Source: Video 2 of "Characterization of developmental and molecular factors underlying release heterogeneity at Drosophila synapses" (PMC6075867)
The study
The authors image vesicle fusion optically at individual release sites of the larval neuromuscular junction, where a motor neuron contacts a body-wall muscle, and ask what sets the release probability of each site.

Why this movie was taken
It shows a dissected larva lacking Synaptotagmin 1 (syt1 null), a calcium sensor on synaptic vesicles. Green is GCaMP6s tethered to the muscle membrane; it brightens locally when glutamate receptors open and calcium enters after vesicle fusion. Red is GluRIIA-RFP, a tagged glutamate receptor subunit marking the postsynaptic density opposite each release site. Single panel, one junction (probably muscle 4, as in the matching figure). The movie first covers a period without nerve stimulation, then a period of 5 Hz stimulation; the frame of the switch is not stated. The methods give 1.3 mM calcium saline, a single focal plane and about 7 to 8 images per second for GCaMP6s; playback timing is not stated and the sample frames show no clock. Scale bar 5 µm.

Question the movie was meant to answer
Without Synaptotagmin 1, where and how often do release events occur along the junction, at rest and during nerve stimulation?

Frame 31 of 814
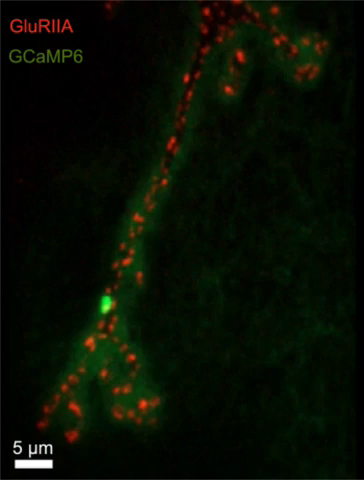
The motor axon runs down the muscle as a branching chain of boutons, and each GluRIIA-RFP spot marks a muscle receptor field facing one release site, or several too close to resolve. Normally, an action potential opens presynaptic calcium channels, and calcium binding to Synaptotagmin 1 triggers docked vesicles to fuse within milliseconds. Glutamate then opens the muscle receptors, and the calcium that enters brightens the membrane-tethered GCaMP6s, which therefore reports transmitter reception rather than presynaptic calcium. This larva lacks Synaptotagmin 1, so the experiment asks where vesicles still fuse, and whether 5 Hz nerve firing can still drive them.

At this moment one site stands out. Just above the fork into the terminal branches, GCaMP6s flares over about 1.5 by 2.5 µm at the edge of the bouton chain, overlapping or abutting receptor spots, while dozens of other receptor fields stay near the dim baseline. Such a confined signal fits fusion of probably a single vesicle, with calcium spreading slightly beyond the receptors. A title card, "Mini Events", precedes this first image, so the nerve is at rest and this is a spontaneous mini. The fusion machinery and receptors therefore work without Synaptotagmin 1; one image cannot tell us how often this site releases.

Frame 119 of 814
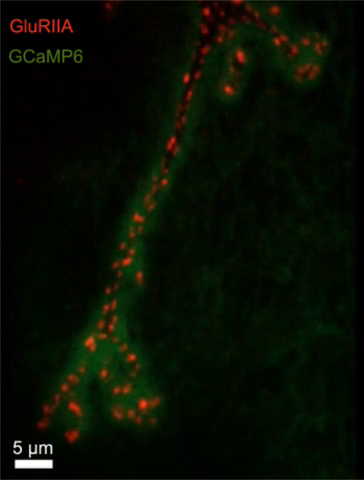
Individual release sites fire one after another at scattered places along the resting junction, as expected if vesicles fuse independently rather than on a shared nerve signal. As the flare above the fork fades, glutamate reaches six further places, a new one roughly every 4 to 12 frames: the upper axon at 39, the branch to the upper right terminal bouton at 47, the axon near the upper branch point at 51, the base of the left branch at 59, the right branch at 67 and the small upper side bouton at 73. Several GCaMP6s responses are strong; the one near the upper branch point is at least as bright as the first flare. Each rises abruptly and then fades over about 12 to 28 frames, as transmitter action ends, the muscle clears the calcium and GCaMP6s releases it.

After the side-bouton event the junction falls silent, and by frame 119 all receptor fields are back at baseline. A busy stretch followed by about 45 quiet frames could be chance among rare independent events.

This many minis in so short a time fits other work, in which fly syt1 nulls have more frequent minis (4.2 per second against 1.6 with Synaptotagmin 1 restored; PMC5617632). No rate can be judged from this stretch alone.

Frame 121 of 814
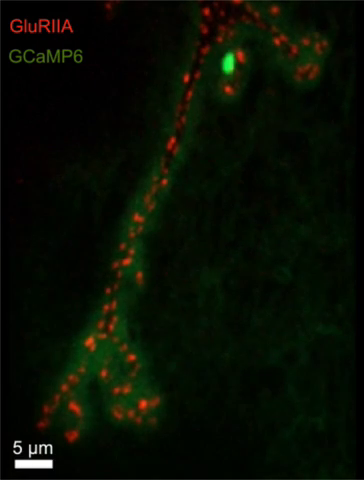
A release site in the small upper side bouton has just fired, probably by fusing a single vesicle. GCaMP6s goes from baseline at frame 119 to an intense flare, about 1.5 by 2.5 µm, by frame 120, and it is still bright at 121. This fast rise is what glutamate-gated calcium entry should produce, and the slower fall has yet to show. The flare sits along the bouton edge facing the main axon, beside the brightest GluRIIA-RFP spot rather than centred on it. The responding receptors may therefore be a dim or out-of-focus field, or one with little tagged GluRIIA.

The neighbouring receptor fields and the rest of the arbor stay quiet, so this is another independent spontaneous event that ends the lull of the last 45 frames. The bouton also gave a smaller signal at about frame 73, within roughly 1 µm of this one, so it has released at least twice, not necessarily from one site. Vesicles lacking Synaptotagmin 1 can still drive a strong local muscle response, although without a control its size cannot be called normal.

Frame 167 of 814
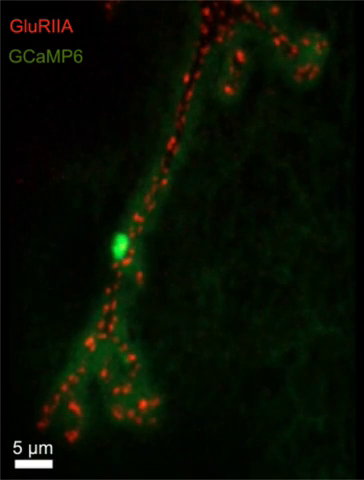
Release keeps moving among sites at rest, and the muscle clears each calcium signal within roughly 15 to 35 frames, the largest taking longest. The side-bouton flare shrinks by frame 129 and is nearly gone by 143, the slow fall expected as calcium is removed and GCaMP6s lets it go. By 137 a receptor field on the main chain and another in the upper right terminal bouton are bright, with a weak signal on the left terminal branch that began slightly earlier. The main-chain signal fades by 152. The terminal-bouton signal instead grows to about 3 by 4 µm and stays near its peak until about 149, so a second vesicle probably fused there or at a neighbouring site.

After a weak signal on the right branch at 161, a new flare appears at 163 on the opposite edge of the main chain and spreads to about 2 by 3.5 µm by 167. It lies about 2.5 µm from the site active at 137, so it is distinct from it. Two or three sites active together fit chance overlap of spontaneous minis, and most fields stay quiet.

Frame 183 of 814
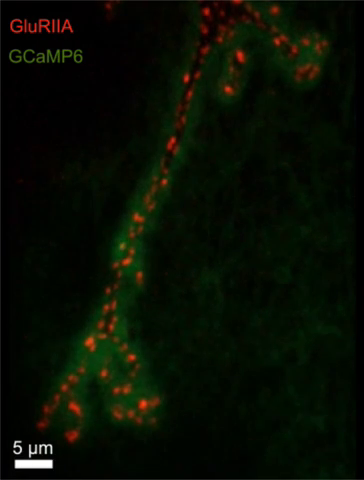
The muscle clears the calcium left by the main-chain event, and no other receptor field visibly fires. The GCaMP6s flare is still intense at frame 170, clearly smaller and dimmer by 172 to 175, and almost gone by 180. With no second rise, this fits one brief glutamate pulse, probably from a single vesicle. Receptor channels close quickly, so the tail mostly reflects calcium removal and its release from GCaMP6s.

As the flare fades, a small GluRIIA-RFP spot emerges near its centre, tying the event to one receptor field that the bright signal had masked. Near-identical neighbouring images suggest each camera image is held for about four movie frames. If playback is real time, the decline took roughly half a second, plausible for GCaMP6s; the "still bright" signal at 121 may then simply repeat the image at 120.

The silence elsewhere shows no sign of firing driven across the arbor, and fits sparse spontaneous release.

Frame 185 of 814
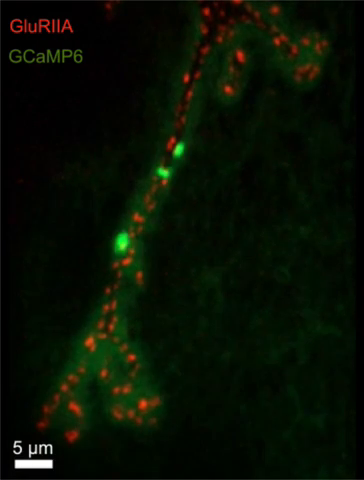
Three receptor fields on the main chain have just been hit by glutamate almost together, the most synchronous release so far. GCaMP6s is near baseline at frame 183, and by 184 all three flares are bright, so the fusions fall within about one camera image. The largest, about 2 by 2.5 µm, covers the same small GluRIIA-RFP spot exposed after the previous event. That site, or an unresolved neighbour, has therefore released again, about 22 frames after its last flare began, or some 0.7 s if playback is real time. The other two, about 4 µm apart and roughly 11 µm further up the chain, sit beside a bright receptor spot and over faint ones, so tag brightness does not predict which fields respond here.

The terminal branches and upper boutons stay quiet. The nerve is at rest, so three at once is probably coincidence among minis that are fairly frequent in this mutant. A shared local cause, such as a rise in presynaptic calcium, cannot be excluded from a single cluster.

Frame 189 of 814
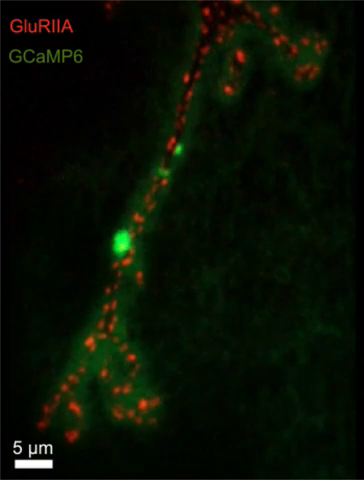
The three neighbouring sites now diverge: the muscle is already clearing calcium at the upper two receptor fields, while calcium at the lower one is still rising. All three GCaMP6s flares hold steady through frame 187, then change together at 188, probably the next camera image. The uppermost keeps about two thirds of its brightness and its neighbour less than half, as expected after one brief glutamate pulse each. The lower flare instead widens from about 1.7 by 2.5 to 2.2 by 3.2 µm.

Slow GCaMP6s binding alone should have delayed all three peaks alike. The lower site therefore probably fused its vesicle later, near the end of the previous exposure, or it, or an unresolved neighbour, released a second one. The same patch also spread over one further image when it fired at 163 to 167, which favours a late-caught or unusually large calcium load over a second vesicle each time. Either way, the apparent synchrony at 184 is only as tight as one camera image, and such spread fits independent minis at rest. No new field responds.

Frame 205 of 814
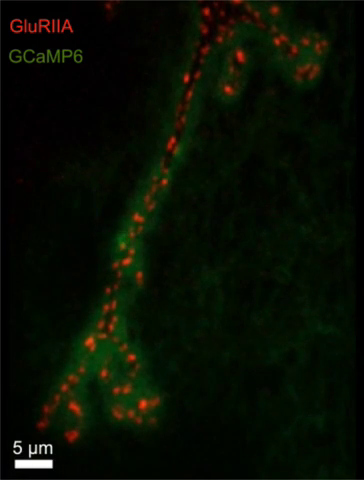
The muscle finishes clearing calcium from the cluster of three events, and no receptor field visibly fires again. The upper two GCaMP6s signals are down to a fifth to a third of their peaks by frame 193 and close to baseline by 205. The lower flare shrinks steadily through 193, 197 and 201, leaving a faint remnant at 205. Its longer life fits its later peak and larger calcium load, and the smooth fall argues against further fusion there after 189.

As the calcium falls, the same small GluRIIA-RFP spot reappears within the remnant, as it did after the event at 167. This supports repeated release onto one receptor field, though an unresolved neighbour remains possible.

If playback is real time, these 16 frames last about half a second. The cluster is thus followed by silence rather than by a train of further events, as expected if it was a chance overlap of minis in a resting terminal.

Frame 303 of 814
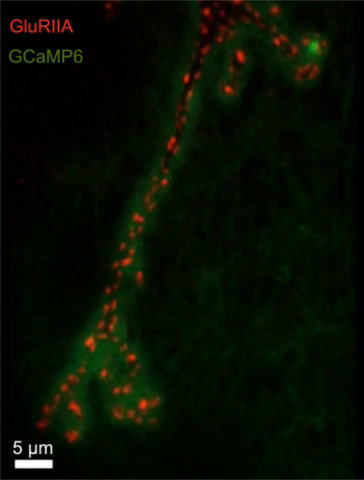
Release continues one or two sites at a time, moving between distant parts of the resting junction as expected for independent spontaneous fusions. GCaMP6s flares over the bright GluRIIA-RFP cluster at the fork from frame 207, peaking at 211 over about 2 µm. A brief response follows on the upper axon at 227. Further up, the axon is weakly active at 245, and at 249 another axon site and the upper right terminal bouton respond together. Glutamate then reaches a receptor spot in the crotch of the fork at 267. At 279 it strikes the upper axon edge hard, about 1.5 µm from the 249 site but within 1 µm of the patch active at 39, so the earlier site may have released again. The muscle clears most of that flare by 303.

The terminal bouton responds again at 291, more strongly by 295 and already fading at 303. The site lies within 0.5 µm of the one active at 249 and had returned to baseline between, so one site, or two unresolved ones, probably fused another vesicle. Some sites may release more often than others, though these few events cannot establish it. No arbor-wide response appears.

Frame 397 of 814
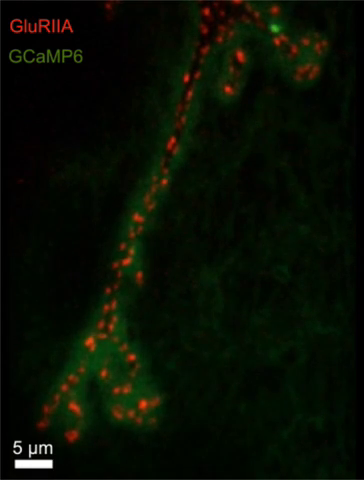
Release stays sparse and keeps moving among sites in the resting junction. The muscle clears the terminal-bouton calcium by frame 319, and the arbor is quiet until a small patch on that bouton's outer edge responds at 335, about 1.4 µm from the earlier site and so probably a neighbour. A weak signal appears beside the upper main axon at 349. At 361 GCaMP6s flares just above the fork, partly over a GluRIIA-RFP spot, with a faint response in a receptor field inside the right terminal branch that began one image earlier. Both are back near baseline by 381.

From 391 glutamate reaches a new patch, about 1.3 µm across, on the branch leading to the upper right terminal bouton, and it is brightest at 397. It lies beside bright GluRIIA-RFP spots rather than on one, so the responding receptors are probably dimly tagged or out of focus.

If playback is real time, this is about three seconds with only four or five events, the sparsest stretch so far. Minis evidently come at irregular intervals.

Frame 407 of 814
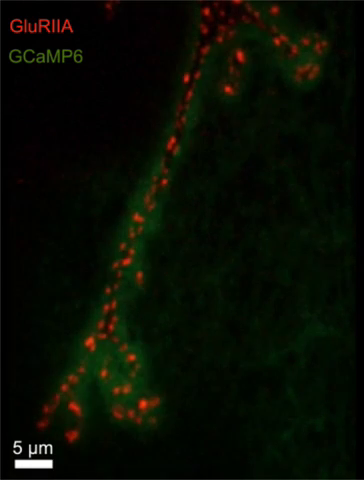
Two more sites release vesicles at rest, and then the recording jumps. Glutamate hits the upper main axon between frames 397 and 399, driving GCaMP6s from baseline to an intense flare of about 2 by 3 µm that is still bright at 405. It lies within about 0.2 µm of the flare at 283, so this site, or an unresolved neighbour, has released again. By 403 a second site, some 24 µm further down the chain, has fired beside GluRIIA-RFP spots, while the signal on the terminal-bouton branch fades.

At 407 all three signals are gone. The muscle has needed about 15 to 35 frames to clear such flares, so calcium removal cannot explain this loss within one camera image. The diffuse GCaMP6s background changes abruptly at the same moment, which marks a cut to another part of the recording. No label announces stimulation, so the junction is still presumably at rest; no receptor field responds at 407.

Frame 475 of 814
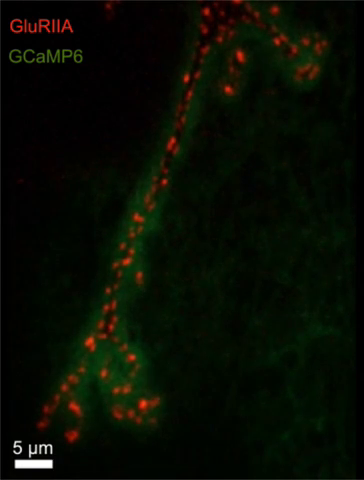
The junction is still presumably at rest and is now very quiet, with only two clear fusions after the cut. No receptor field responds until glutamate reaches the base of the left branch at frame 421. By 425 a stronger GCaMP6s flare, about 1.2 by 1.7 µm, sits beside GluRIIA-RFP spots on the lower main chain. The muscle clears most of this calcium by 441. At 447 to 452 two weak signals follow, one on the upper axon and one over a bright receptor spot about 2.5 µm below the flare, so probably at a neighbouring site. By 464 and 475 the arbor is silent.

At real-time playback this spans a little over two seconds. Two clear events are fewer than in most stretches before the cut, but such a short sample fits the irregular timing of minis. The baseline GCaMP6s is slightly dimmer and its pattern has shifted, so a change in focus could also hide some events.

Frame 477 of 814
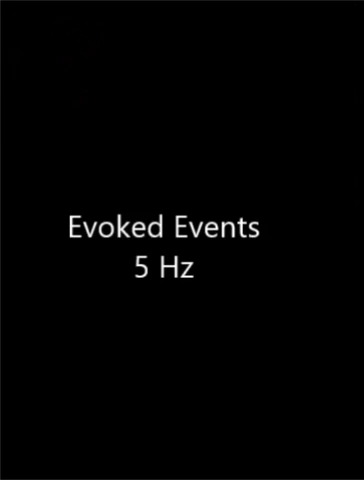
The resting recording ends: a title card, "Evoked Events 5 Hz", replaces the junction, so stimulated release comes next and everything shown so far was spontaneous, as the opening card said.

Those minis show that vesicles lacking Synaptotagmin 1 still fuse at scattered sites, some apparently repeatedly, and that the muscle responds strongly. About 33 clear events occurred in 15 s of resting images at real-time playback, or 2.2 per second over about 87 resolved receptor spots, roughly one per spot every 40 s. In the same study's movie of a larva not described as mutant, clear events between impulses came at about 0.3 to 0.5 per second over more spots. Display settings and animals differ, but the direction agrees with other work, where Synaptotagmin 1 also restrains spontaneous fusion and its loss raises mini frequency (PMC5617632).

This is the baseline for what follows. If calcium entering with each impulse can still trigger fusion through another sensor, release should exceed it, probably with loose timing; if not, it should look much the same.

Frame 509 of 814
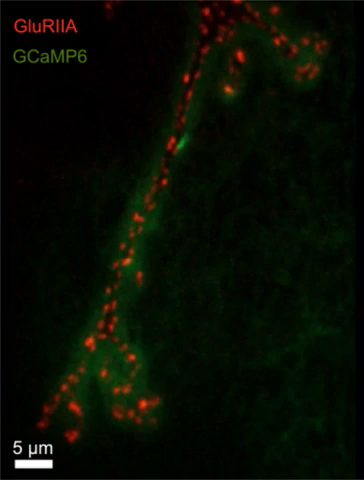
With the stimulated recording now showing, the nerve is presumably firing at 5 Hz, yet this first image shows sparse release. The one clear response is on the upper main axon, where glutamate has opened receptors along the muscle-facing edge and GCaMP6s brightens over roughly 1 by 2 µm beside a GluRIIA-RFP spot. Fainter signals, which may be starting or ending, ring the receptor spot at the tip of the small upper side bouton and mark one mid-chain site. Nearly all the other fields on the chain and terminal branches stay at baseline.

With Synaptotagmin 1 present, impulses look quite different: in the same study's movie of a larva stimulated at 0.3 Hz, each visible response lights about 12 to 19 sites along the junction within one or two camera images. No such shared response appears here. That fits loss of the fast calcium trigger, but one image may fall between impulses, and no stimulus marker shows when they arrive. The visible event could be delayed evoked release through another calcium sensor or simply a mini, so rate must be judged over later images.

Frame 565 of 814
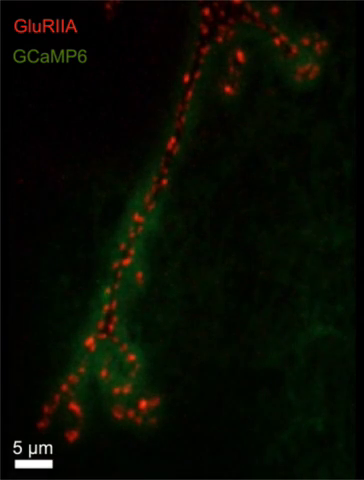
Under 5 Hz stimulation release is busier than in most resting stretches, and a few distant sites now respond almost together. As the upper-axon signal fades, the tip of the side bouton, a mid-chain site and the base of the left branch all brighten by frame 513, within one camera image and spread over about 40 µm. The left-branch base grows further by 517. Glutamate reaches the receptor cluster at the fork at 523, and a weaker mid-chain site, about 1.5 µm from the first, at 527.

The strongest response follows on the lower main chain, starting at 531 and covering about 2 by 3 µm at 535. By 545 it has become a narrower, longer strip reaching toward the fork. Simple clearance should shrink it in place, so a site about 2.5 µm away probably fused a vesicle too. The left-branch base responds again at 539. By 565 only a faint remnant is left.

If playback is real time, about nine impulses passed with about eight new fusions and no arbor-wide response, fitting a missing fast trigger. Three sites rising together could be loosely timed evoked release, although three also coincided at rest at 184, so minis could still explain them.

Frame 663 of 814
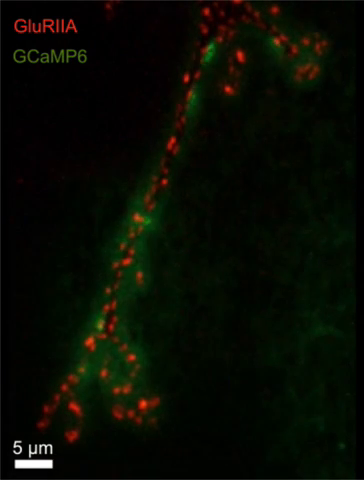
Release has become frequent and culminates in the most widespread burst yet. After two weak signals at 577 to 579 and one in the right terminal branch at 591, GCaMP6s flares hard just above the fork at 599, on the left branch at 605 and in the upper right terminal bouton at 609. Mid-chain responds at 625, and a mid-chain spot and the lone receptor spot beside the chain respond together at 635. Then four separated sites fire within about two camera images: the branch to the terminal bouton at 651, and two upper-axon sites and the left-branch base at 655, spanning about 50 µm. One of the axon sites lies within 0.5 µm of the patch that flared at rest at 283 and 401.

By 663 those four are fading tails, while mid-chain and the edge above the fork have newly fired. The fork-edge signal is within about 0.5 µm of the flare at 599, suggesting repeated fusion there.

At real-time playback, about 16 impulses accompany some 15 fusions, about twice the resting pace. Impulses therefore probably still promote some fusion through another calcium sensor, but loosely. Most receptor fields remain quiet, as expected without the fast trigger; in other work syt1 nulls likewise keep a small, largely asynchronous evoked response (PMC5617632).

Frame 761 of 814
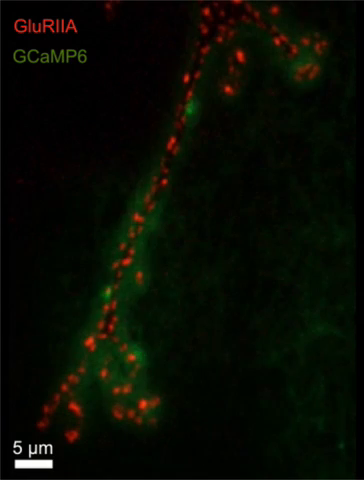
After the burst, release settles to one to three new sites at a time. A mid-chain response that began at 663 peaks by 667, and the muscle clears the burst's calcium by about 679. At 689 a patch on one edge of the chain just above the fork fires, and one camera image later the opposite edge, under 2 µm away, flares hard over about 1.5 by 3.5 µm. A smaller response follows near the upper branch point at 695. The outer right branch responds at 709 and again at 719, about 1.5 µm further along, and by 727 the arbor is nearly quiet.

At 737 the lone receptor spot beside the chain and the upper right terminal bouton, about 36 µm apart, respond in the same image. The left chain edge flares at 749, then the upper axon and the outer right branch together at 755. The right-branch signal is exactly where it was at 709, suggesting another fusion at that site or a close neighbour. At 761 all three are fading.

At real-time playback, about 16 impulses accompany some ten clear fusions. That is fewer than in the burst but still more than in most resting stretches of this length. Pairs of distant sites lighting together hint at loosely timed evoked release, though chance overlap of minis fits too.

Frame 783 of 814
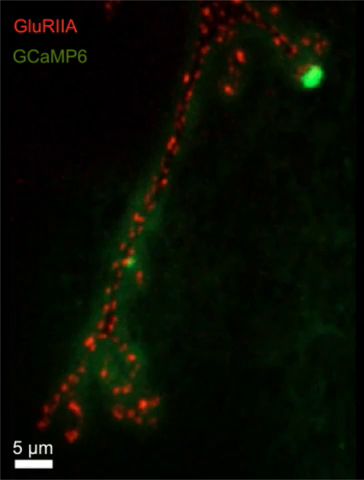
After a brief lull, vesicles have just fused in the upper right terminal bouton and at a mid-chain site about 34 µm away, both within roughly one camera image. The muscle first clears the calcium left at 761. A weak response appears inside the right terminal branch at 768, and by 776 to 779 the arbor is near baseline. By 783 GCaMP6s flares intensely over about 2.5 by 3 µm on the bouton's outer edge, hiding part of its GluRIIA-RFP cluster, and a dimmer signal about 1 µm across abuts a mid-chain receptor spot.

The bouton has responded several times before, at rest and under presumed stimulation, so it may hold relatively active sites. The strength of this flare shows that glutamate reception there remains robust.

At real-time playback about three or four impulses passed. The near-simultaneous pair could be loosely timed evoked release, but coincident minis fit equally well, since almost every other receptor field stays silent.

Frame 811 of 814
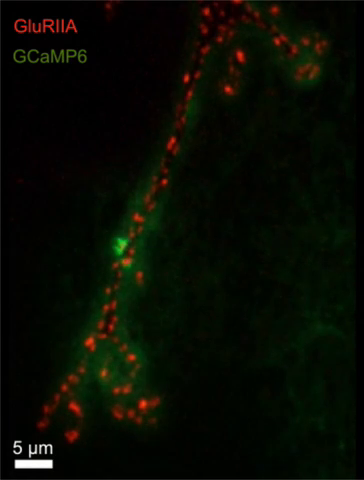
Release sites keep taking turns under 5 Hz stimulation, with no visible response shared across the arbor. The muscle clears the terminal-bouton calcium in place, quickly at first and then more slowly, and GCaMP6s is almost at baseline by frame 803, as one brief glutamate pulse would predict. Meanwhile, glutamate reaches the muscle-facing edge of the upper axon by 793, exactly where it did at 755, then a receptor spot inside the right terminal branch that was also active at 591, brightest at 797; both signals decay. At 809 a flare begins on the left chain edge and by 811 covers about 1.5 by 2.5 µm. A weaker signal rises at 811 over a receptor spot nearly 3 µm below it, close to the mid-chain site active at 783.

At real-time playback, four or five impulses passed and these new responses mostly began at different times. That staggering fits loss of the fast Synaptotagmin 1 trigger, while vesicle fusion and glutamate reception persist. The repeats suggest that some sites release more readily than others. Delayed evoked release and minis remain inseparable event by event, because no stimulus timing is shown.

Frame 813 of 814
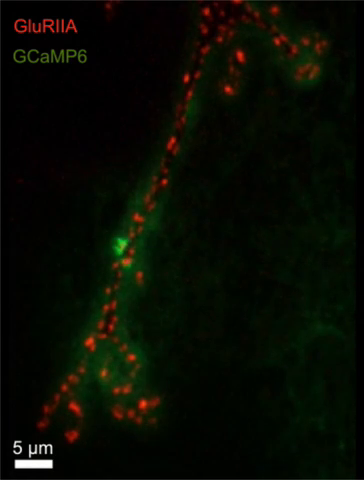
The junction does not visibly change: the muscle patch on the left chain edge keeps the same bright GCaMP6s signal, and the weaker one over the receptor spot just below it also persists. Frames 811 and 813 are one held camera image, so this steadiness does not mean glutamate is still acting or that calcium clearance is slow. The movie ends before these signals decay.

Across the recording, vesicles without Synaptotagmin 1 fused at scattered sites, some apparently repeatedly, both at rest and during the labelled 5 Hz period. Clear events came at about 2.2 per second at rest and 4.2 per second with stimulation, so nerve firing probably still promotes fusion modestly, by about 0.4 extra events per impulse. None of the responses was arbor-wide, whereas a junction with Synaptotagmin 1 shows about 12 to 19 sites per response in the same study's 0.3 Hz movie. Impulses have therefore lost most of their fast trigger. The rise rests on one junction and is weakest for the brightest events, so part of it could be chance or a change in focus.

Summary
Each motor nerve release site can fuse a vesicle onto a muscle receptor field; glutamate then admits calcium that GCaMP6s reports. Synaptotagmin 1 normally ties fusion to calcium entering with each impulse. Title cards mark a resting part, "Mini Events" (images from 31 to 475, with a cut at 407), and a stimulated part, "Evoked Events 5 Hz" (images from 509). At rest, minis were scattered and irregular, usually with one or two sites active; three responded within one camera image at 184. Flares rose abruptly and faded over about 12 to 35 frames as the muscle cleared calcium.

During 5 Hz firing, single sites still mostly took turns, but events were more frequent. Three sites rose together at 513, and four fired within about two images at 651 to 655. No arbor-wide response appeared. Thus fusion and glutamate reception persist, and impulses probably still add some loosely timed release, while fast, shared release is not seen. Real-time playback, which would make the movie about 27 seconds long, fits the camera rate.

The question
Where is fairly clear: release occurs at scattered sites along the main chain, side bouton, fork and terminal branches, at rest (31, 51, 121, 167, 184, 283, 401) and under stimulation (535, 599, 655, 693, 749, 783, 811), often within 1 µm of the same places. How often can be estimated. At real-time playback, counting abrupt GCaMP6s rises gives about 33 events in 15 s at rest (2.2 per second) and 43 in 10 s at 5 Hz (4.2 per second). The ratio stays between about 1.5 and 2.0 as the brightness limit is changed, but is statistically weak for the brightest events. The excess is about 0.4 event per impulse. In the same study's 0.3 Hz movie of a larva not described as mutant, each visible response lit about 12 to 19 sites and minis were rarer, about 0.3 to 0.5 per second, over more receptor spots. This agrees with other work: syt1 nulls lose most synchronous release, keep largely asynchronous release, and have more frequent minis (PMC5617632, PMC7224696). Limits are one junction, different stimulus rates and display settings, a changing background, unmarked impulses and a single focal plane. The events showed no detectable 5 Hz rhythm, but about 7.5 images per second is too slow to exclude one.

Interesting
1. Some patches respond both at rest and during firing. An upper-axon patch flares at 39, 283, 401 and 655, and a left-chain patch at 167, 185 and 811, each within about 0.9 µm. The same receptor fields probably serve both kinds of release; confidence is moderate. With roughly 75 events over about 87 spots, one field with four would be expected by chance, so a true hot spot is unproven. Compare longer repeat counts with random expectation.

2. Responses often lie off the GluRIIA-RFP spots: the median distance from the peak to the nearest spot is 0.6 µm, and a quarter exceed 1 µm. Receptors poor in tagged GluRIIA, perhaps containing GluRIIB, may respond. However, the GluRIIA image barely changes throughout and may be a single reference picture, so drift, focus or misalignment could also explain this. Confidence is low. Label GluRIIB and a shared subunit, with alignment controls.

3. Clusters of three or four sites occurred at 184 (rest), 513 and 651 to 655 (stimulated). The stimulated ones may be loosely timed release after an impulse; the resting one shows that coincidence, or shared presynaptic calcium, can do the same. Confidence is low. Record stimulus times and faster images, and test clustering against shuffled events.

